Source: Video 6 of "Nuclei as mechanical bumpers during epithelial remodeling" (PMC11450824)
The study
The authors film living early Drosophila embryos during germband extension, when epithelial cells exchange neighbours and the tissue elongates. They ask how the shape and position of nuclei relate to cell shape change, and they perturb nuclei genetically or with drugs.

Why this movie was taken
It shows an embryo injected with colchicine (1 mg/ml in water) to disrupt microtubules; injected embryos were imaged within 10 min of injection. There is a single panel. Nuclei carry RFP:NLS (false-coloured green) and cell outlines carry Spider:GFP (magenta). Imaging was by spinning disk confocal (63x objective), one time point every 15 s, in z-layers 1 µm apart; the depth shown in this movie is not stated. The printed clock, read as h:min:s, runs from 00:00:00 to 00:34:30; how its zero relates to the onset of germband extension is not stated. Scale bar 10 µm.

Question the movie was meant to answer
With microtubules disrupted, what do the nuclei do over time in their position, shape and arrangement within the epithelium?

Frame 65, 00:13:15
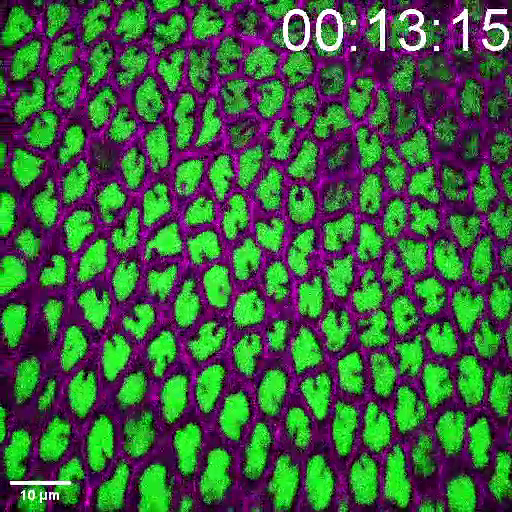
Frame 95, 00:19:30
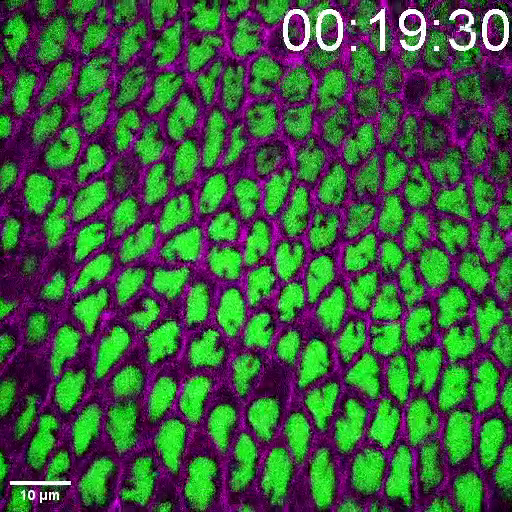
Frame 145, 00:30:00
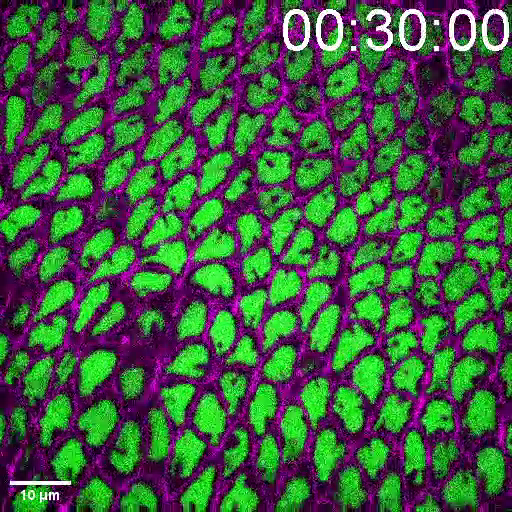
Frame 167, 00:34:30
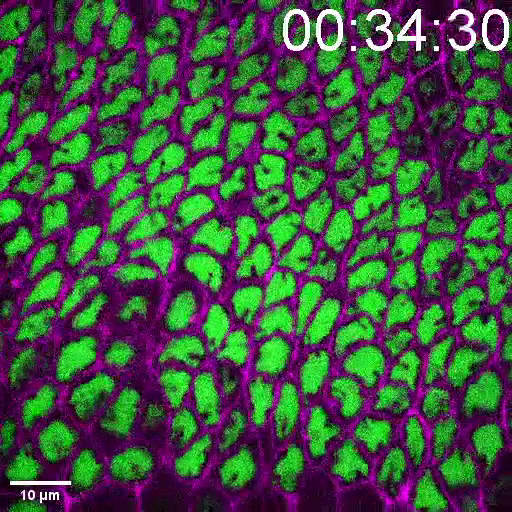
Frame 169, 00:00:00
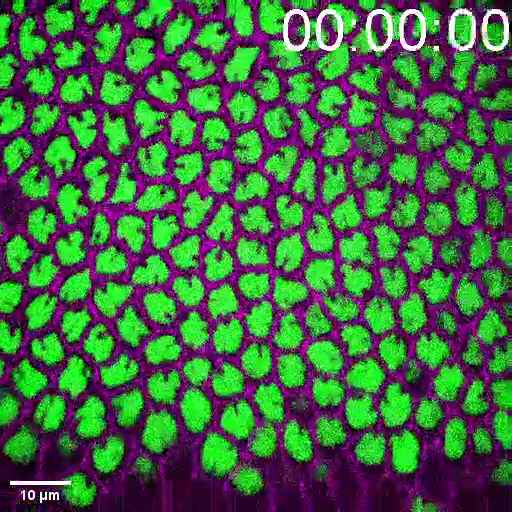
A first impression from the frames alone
The sheet converges and extends while most nuclei stay in one layer, although cells are not elongated along the extension axis. Seen: from about 13 min the sheet narrows across the sparse margin and lengthens parallel to it, while nuclei stay packed at the imaged level. Many cells and nuclei are stretched obliquely or across the margin rather than along it. Inference: the earlier stretch relaxing could supply part of the extension. The later strain of about a fifth probably needs neighbour exchange, although I identified no clear exchange. If so, side-by-side nuclei either do not block intercalation or slow it so that it is partly replaced by shear. The notes measured strain but not how it divides between cell shape and rearrangement.

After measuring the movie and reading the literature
Microtubule-disrupted sheet extends by recoil plus slow rearrangement
In the one filmed fly embryo with disrupted microtubules, the cell sheet still narrows and lengthens while its nuclei stay at one level, but less than in one untreated embryo, and roughly a quarter to a half of the change is cells recovering from an earlier sideways stretch rather than changing places.

This compares one colchicine embryo with one uninjected control; no vehicle-injected or second colchicine film exists, so drug effect and nuclear cause are untested.

The observation holds. After an early stretch across the future extension axis, tracked nuclei show about +0.22 extension and -0.32 convergence from 13 min (second tracker). In-plane nuclei go from 118 to 111, while in the control they fall from 125 to 66. Cells are never elongated along the extension axis, but neither are control cells, so that feature is not a drug effect.

Where does extension come from? Outlines assign 0.099 of 0.268 axial shear to cell shape (37%), against 0.115 of 0.722 (16%) in control. Nuclear triangles give 25% against 8%, nuclear shape 51% against 12%. The share is therefore a quarter to a half. Rearrangement is 0.17-0.20 against 0.58-0.61, and the quadrants do not overlap: 0.106-0.210 in 4 of 4 against 0.472-0.612 in 4 of 4. Exchange does occur: 57 of 86 contact changes have the axis-extending orientation (p=0.003), against 49 of 66 in control.

Several measurements pull the other way. Triangles make the early stretch only 46% shape (39% in control), where outlines make it about all shape. Contact-loss fractions differ less than strain (0.025/0.043/0.094 against 0.035/0.124/0.104), though the control sample is biased toward cells with level nuclei. In the last window only 26 of 45 changes are oriented. In the 13-23 min window shape change cannot be told apart between embryos (0.048±0.02, 0.029±0.02). Single T1s were not confirmed by eye.

The first reader's interpretation is thus partly supported: recoil contributes and exchange persists, slowly. Replacement by shear is not supported; transverse shear is small. That crowding causes the slowing is not tested. The kuk plus colchicine film hardly extends, which fits crowding but is unaligned, and does not repeat the persistence.

The paper reports the core with vehicle controls: level nuclei, vertical-interface contraction down 60%, AB extension down 67%, gross extension modestly reduced, myosin polarity kept (Figs. 6, 7, S3). Fig. 8 concerns kuk plus colchicine. I found no strain split in the passages read. Early stretch and recovery are known in wild type (PMC11081494; PMC11658770). In Kr embryos weaker intercalation comes with more axial elongation (PMC4636290), not seen here.

What remains new is one embryo's split between recoil and rearrangement: modest, and unreplicated.

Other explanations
1) Relaxation alone, no exchange: about 0.05. Shape gives at most about half; 57 of 86 contact changes are oriented.
2) Crowded nuclei themselves slow exchange (the paper's view): about 0.5 as main cause, untested here. Colchicine could act otherwise; retained myosin polarity (Fig. S3B) argues against only one route. V9 fits it but is unaligned.
3) Staging, injection or field position explains the lower strain: about 0.2. The control is uninjected and clocks are unaligned, although the early stretch ends near 13 min in both. The paper's matched controls point the same way.
4) Shear replaces intercalation: about 0.1. Transverse shear is about -0.03, rotation 4-7 deg; this can turn cross-stretched cells obliquely (inference) but adds little extension.
5) Tracking, drift or depth artefact: about 0.05 for the strain (two trackers, four quadrants). Cell tilt at one depth could bias shape and stays open. Dispersed nuclei bias the control sample.

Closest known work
PMC11450824 (source, opened): same experiment and main result; no strain partition found.
Nearest for the recoil: PMC11081494 (opened by keyword): wild type and twist; mesoderm pull stretches ectoderm cells along DV without passive intercalation, then they shrink back. No microtubule or nuclear perturbation.
PMC11658770 (opened by keyword): wild-type strain partition; early stretch with little rearrangement, then extension mainly by rearrangement. No drug.
PMC4636290 (opened by keyword): in Kr embryos low intercalation goes with more AP cell elongation in posterior fields; not seen here, but field position is unknown.
PMC12697561 (opened by keyword): later paper; CLASP/Patronin loss blocks nuclear dispersion; colchicine spares some perinuclear microtubules. No strain partition in passages read.
PMC13060839 (abstract only): anterior and posterior germband extend differently.
Left as new: only the split between shape recovery and rearrangement in one colchicine embryo.

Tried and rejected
Absence of axial elongation as a drug effect: rejected, the control film shows it too. Shear as a large substitute for exchange: rejected. Pure relaxation: rejected. My earlier statement that contact changes are only weakly oriented was wrong except for the last window. Calling the early stretch almost wholly cell shape was too strong, because triangles disagree. Single T1 confirmation by montage was inconclusive. V9 as a repeat failed. Checks crashed and 35 returned nothing; rerun as 22, 42, 38. Linking exchange to local nuclear level was not attempted: too few out-of-plane nuclei.

